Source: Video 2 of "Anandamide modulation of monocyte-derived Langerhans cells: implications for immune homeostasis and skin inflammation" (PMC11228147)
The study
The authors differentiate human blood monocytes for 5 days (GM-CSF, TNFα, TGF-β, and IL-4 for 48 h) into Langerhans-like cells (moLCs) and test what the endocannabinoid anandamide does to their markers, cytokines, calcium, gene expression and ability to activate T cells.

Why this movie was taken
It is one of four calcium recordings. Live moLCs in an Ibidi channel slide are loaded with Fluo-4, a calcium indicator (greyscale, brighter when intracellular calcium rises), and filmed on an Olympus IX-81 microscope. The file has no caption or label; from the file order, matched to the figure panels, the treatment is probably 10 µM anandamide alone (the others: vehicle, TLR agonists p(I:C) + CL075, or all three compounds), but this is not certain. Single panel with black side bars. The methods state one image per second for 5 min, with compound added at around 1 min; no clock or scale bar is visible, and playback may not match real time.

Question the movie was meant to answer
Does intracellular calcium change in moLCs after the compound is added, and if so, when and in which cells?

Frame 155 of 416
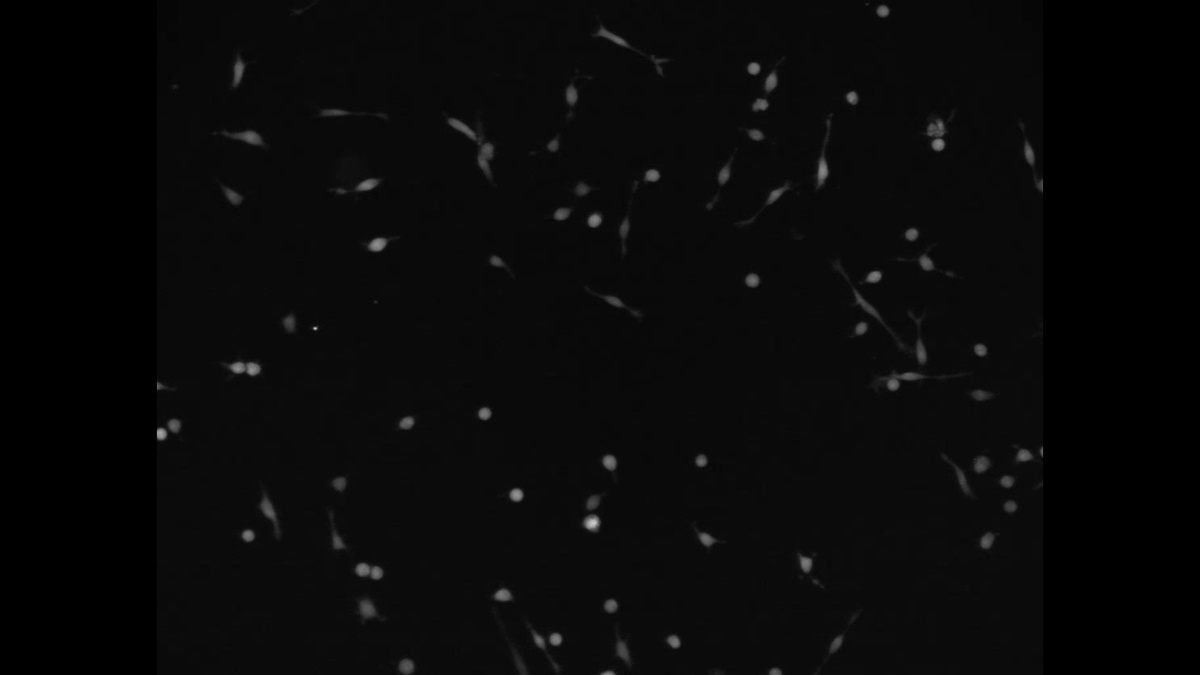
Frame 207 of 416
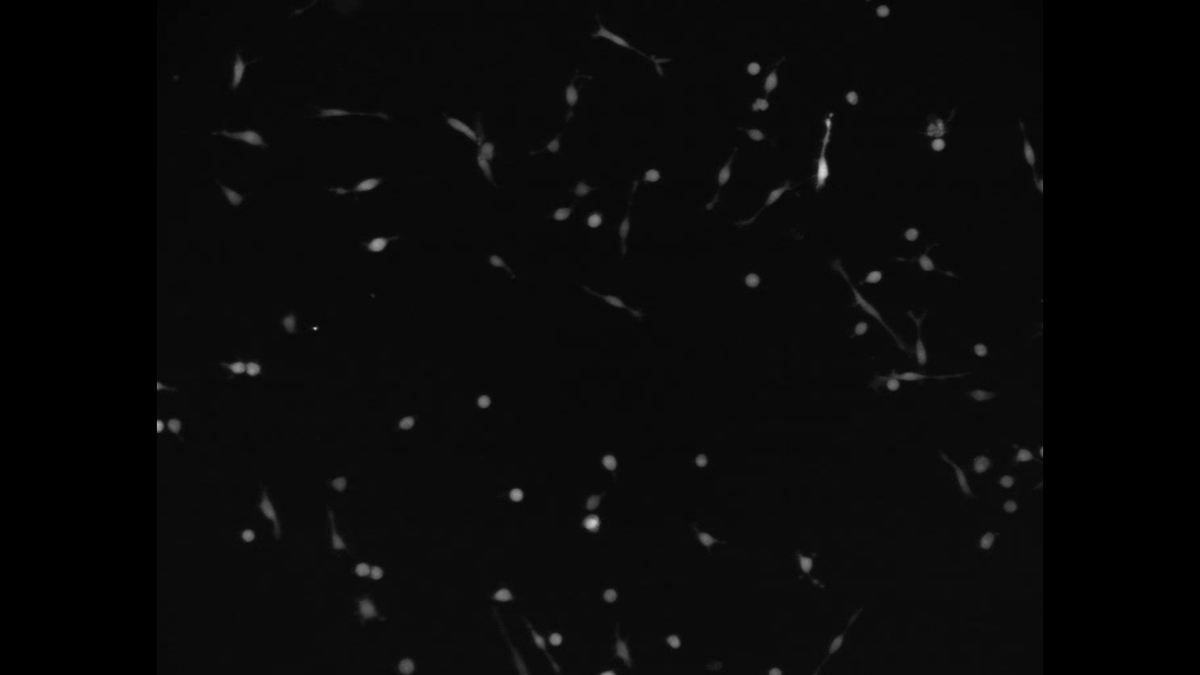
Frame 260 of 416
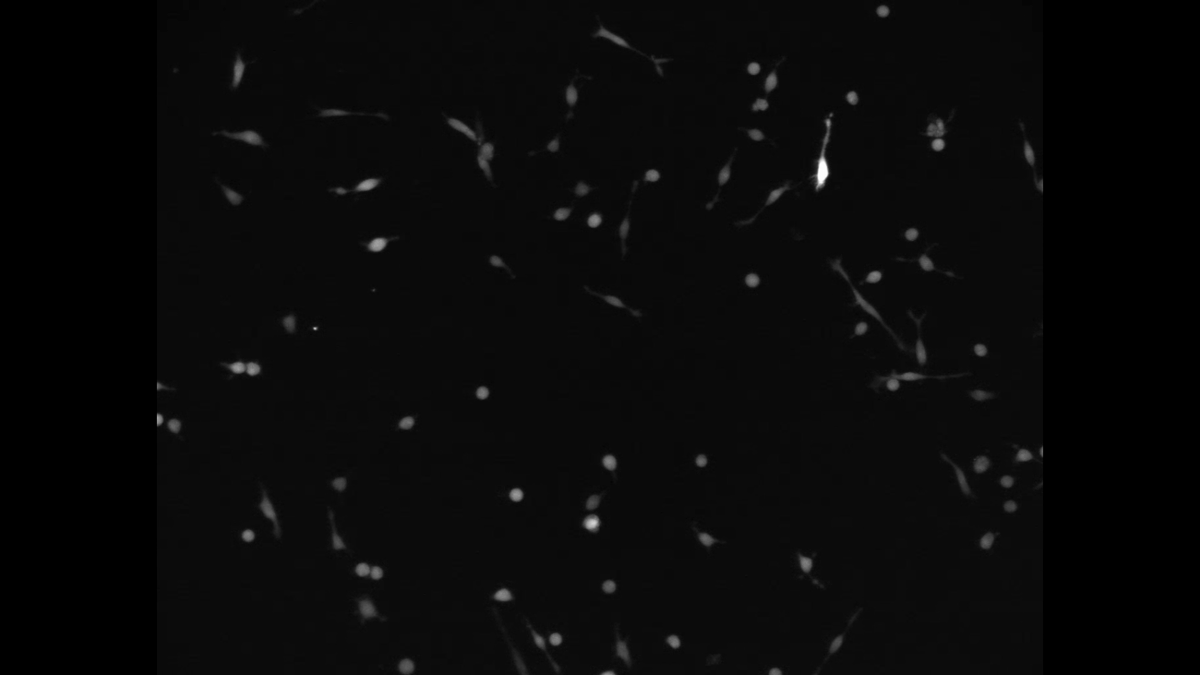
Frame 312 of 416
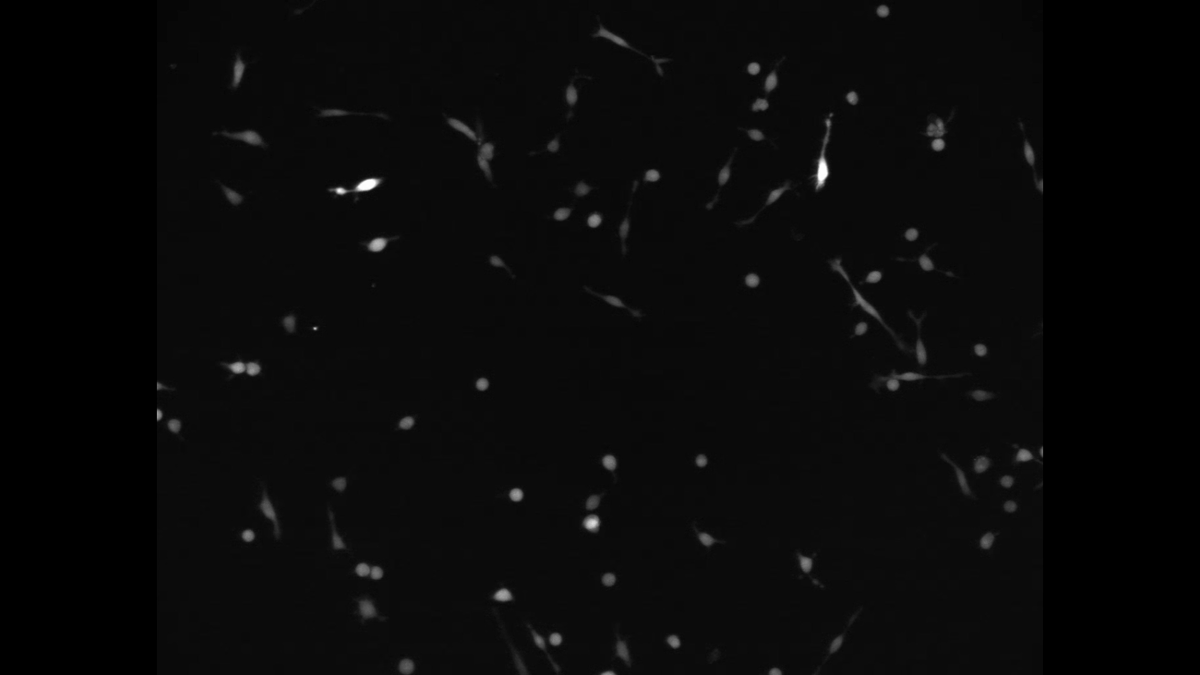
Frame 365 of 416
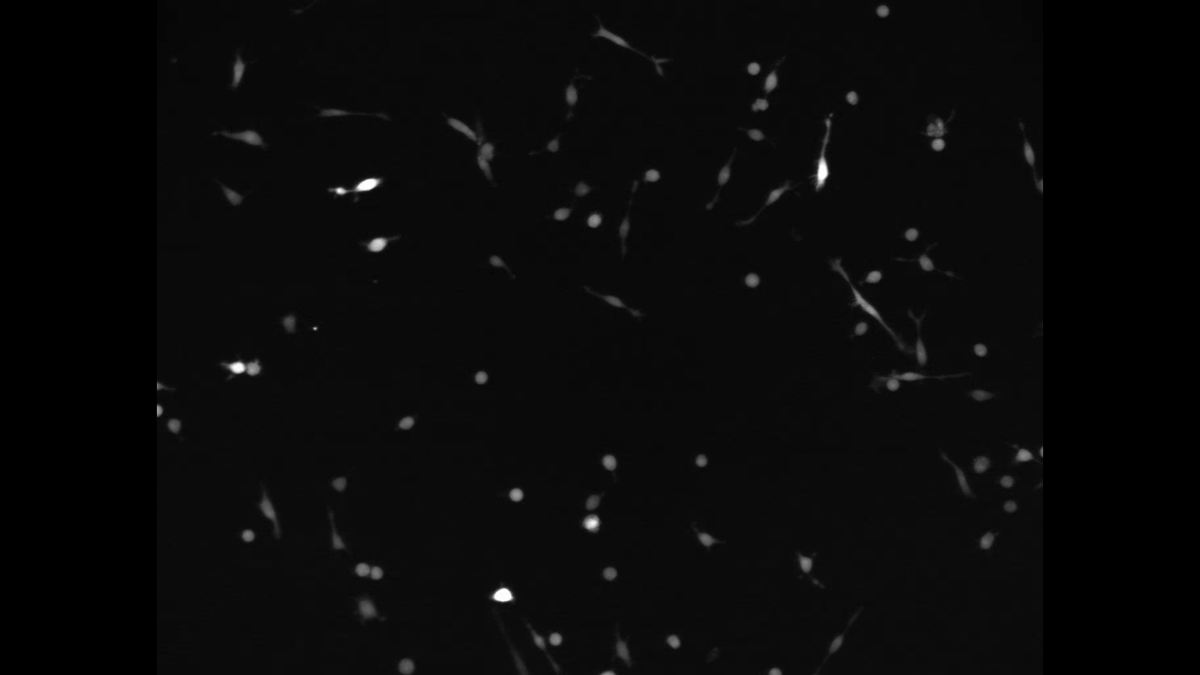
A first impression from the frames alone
A small minority of moLCs raise calcium late, out of step, and do not return to rest. Seen: no responder rises promptly after the flow near frame 42. The first creeps up from about 130 and rises steeply from about 175, while others start as late as 360. None returns to baseline by 415. Established: receptor-driven store release usually gives prompt transients or oscillations, whereas a lasting plateau needs entry to keep up with clearance. Inference: each cell may carry a slow process (lipid uptake, store depletion, channel sensitisation or early membrane stress) to its own threshold. Averaging the field would hide this. The earlier notes found no comparable rises in the probable vehicle recording, but treatment identity rests on file order.

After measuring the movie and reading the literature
Few cells answer anandamide late, and stay bright
In the recording matched to anandamide, 7 of about 75 immune cells brighten with calcium one after another, a minute or more after addition, and are still bright when filming stops; the source paper already plots and describes this delayed response in a few cells.

No test in these files can show the cause of the calcium rise: there are no blockers, no calcium-free medium, no viability dye, and one recording per condition. What can be shown is which cells brighten, when, and under which probable treatment.

The observation is right. Seven of about 75 cells in the movie rise above twice their resting Fluo-4 signal, one after another. The first creeps up from about frame 133 and reaches half of its rise at 188 in its process and 211 in its body; the last is half-way only at 391. None is back at rest at the end. That statement is limited by the film's length: the first cell has already fallen by a third of its rise, while the late ones have barely peaked. Five of the seven bodies are clipped at 255 and another reaches 252, so the plateaus may hide structure.

Repeated frames mean that 416 file frames stand for about 194 in the authors' plots. On that axis three cells peak at about 112, 157 and 175 s, as do three traces of Figure 3B, so this is very probably the anandamide recording. Video 4, matched to Figure 3D in the same way, has 10 responders among about 66 cells, on a rising baseline. Without anandamide the counts are 0 of 108 in Video 1 and 1 of 121 in Video 3, the one reaching 1.84-fold. That single late riser speaks against strict specificity. Video 1's only large 'riser' is a floating cell.

The source paper reports the finding. It calls the signal delayed, says few cells respond, argues for a downstream effect, and plots single-cell traces that stay above rest. It plots fewer large rises than the movies contain, and its word 'transients' does not fit them well.

The first reader's idea of a slow process reaching a private threshold in each cell fits the data, but so do metabolite-driven TRPV4 opening, store-operated entry and early membrane stress. No halo of dye appears, yet the first spindle loses 29% of its total light, so slow leak is not excluded. Arachidonic acid, a related lipid, gives a slow stable rise at low dose in endothelial cells.

One detail is not in print: in two of the seven cells a process brightens before the body, also in unclipped pixels. It was not clear in the others or in Video 4, so it is only a lead.

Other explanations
(1) Early membrane stress or injury in susceptible cells, 25%. For: one-way late plateau with 10 µM lipid; the first spindle loses 29% of its summed light between frames 240 and 410 (83571 to 59632), which fits dye loss as well as bleaching or calcium falling. Against: outlines and processes stay intact, and no brightening around responders (local background 9-13); the paper's PrestoBlue assay shows no viability loss, but that is bulk and after days. Needs a dye-exclusion test; cannot be run. 
(2) Channel opening by anandamide metabolites, e.g. TRPV4, 30%. For: a delay fits a metabolic step; paper says moLCs express TRPV4; a reference title in PMC6678502 reads 'Anandamide and arachidonic acid use epoxyeicosatrienoic acids to activate TRPV4 channels' (that paper not opened). Against: no blocker data. 
(3) Store release then store-operated entry, 25%. For: plateau. Against: no initial spike seen. 
(4) Spontaneous or light/flow-driven rises, 12%. For: 1 of 121 cells in Video 3. Against: 0 of 108 in Video 1. 
(5) Floating cells, focus or drift, 2%. For: a floating cell made the Video 1 'riser' and a brief bump in Video 2 at frame 76. Against: the seven stay in place, body and process brightening together in the same outline.

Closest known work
PMC11228147 (source, opened): the same finding, plotted cell by cell. Left as new: only the counts and the within-cell order. 
PMC6678502 (opened, passages): arachidonic acid in human brain endothelial cells; 3 µM gives a slow elevation that stays up, 30-300 µM a fast transient then plateau, by InsP3R3, TPC1-2 and TRPV4. Same: related lipid, sustained rise. Differs: compound, cell type, calcium onset immediate. 
PMC9563019 (opened, passages): 5 µM methanandamide gave no significant rise in neuroblastoma cells; WIN55212-2 did, partly by store-operated entry. Differs in compound and cell. 
PMC12955749 and PMC5585255 (search openings only, not opened): off-target TRPC entry by a CB2 ligand; EET binding to TRPV4.

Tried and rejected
Whole-field slow rise as a weak general response: rejected, equal drift in Video 1 (1.14x both). Video 1 17x ROI: a floating cell arriving. Video 2 bump at (622,650), frame 76: a round cell floating across a resident one. Baseline brightness as predictor of response: responders span the population range. Process-first order as a general rule: not upheld in Video 4. Dye spilling from responders: no local halo, but the 29% loss of total signal in the first spindle leaves slow leak open.

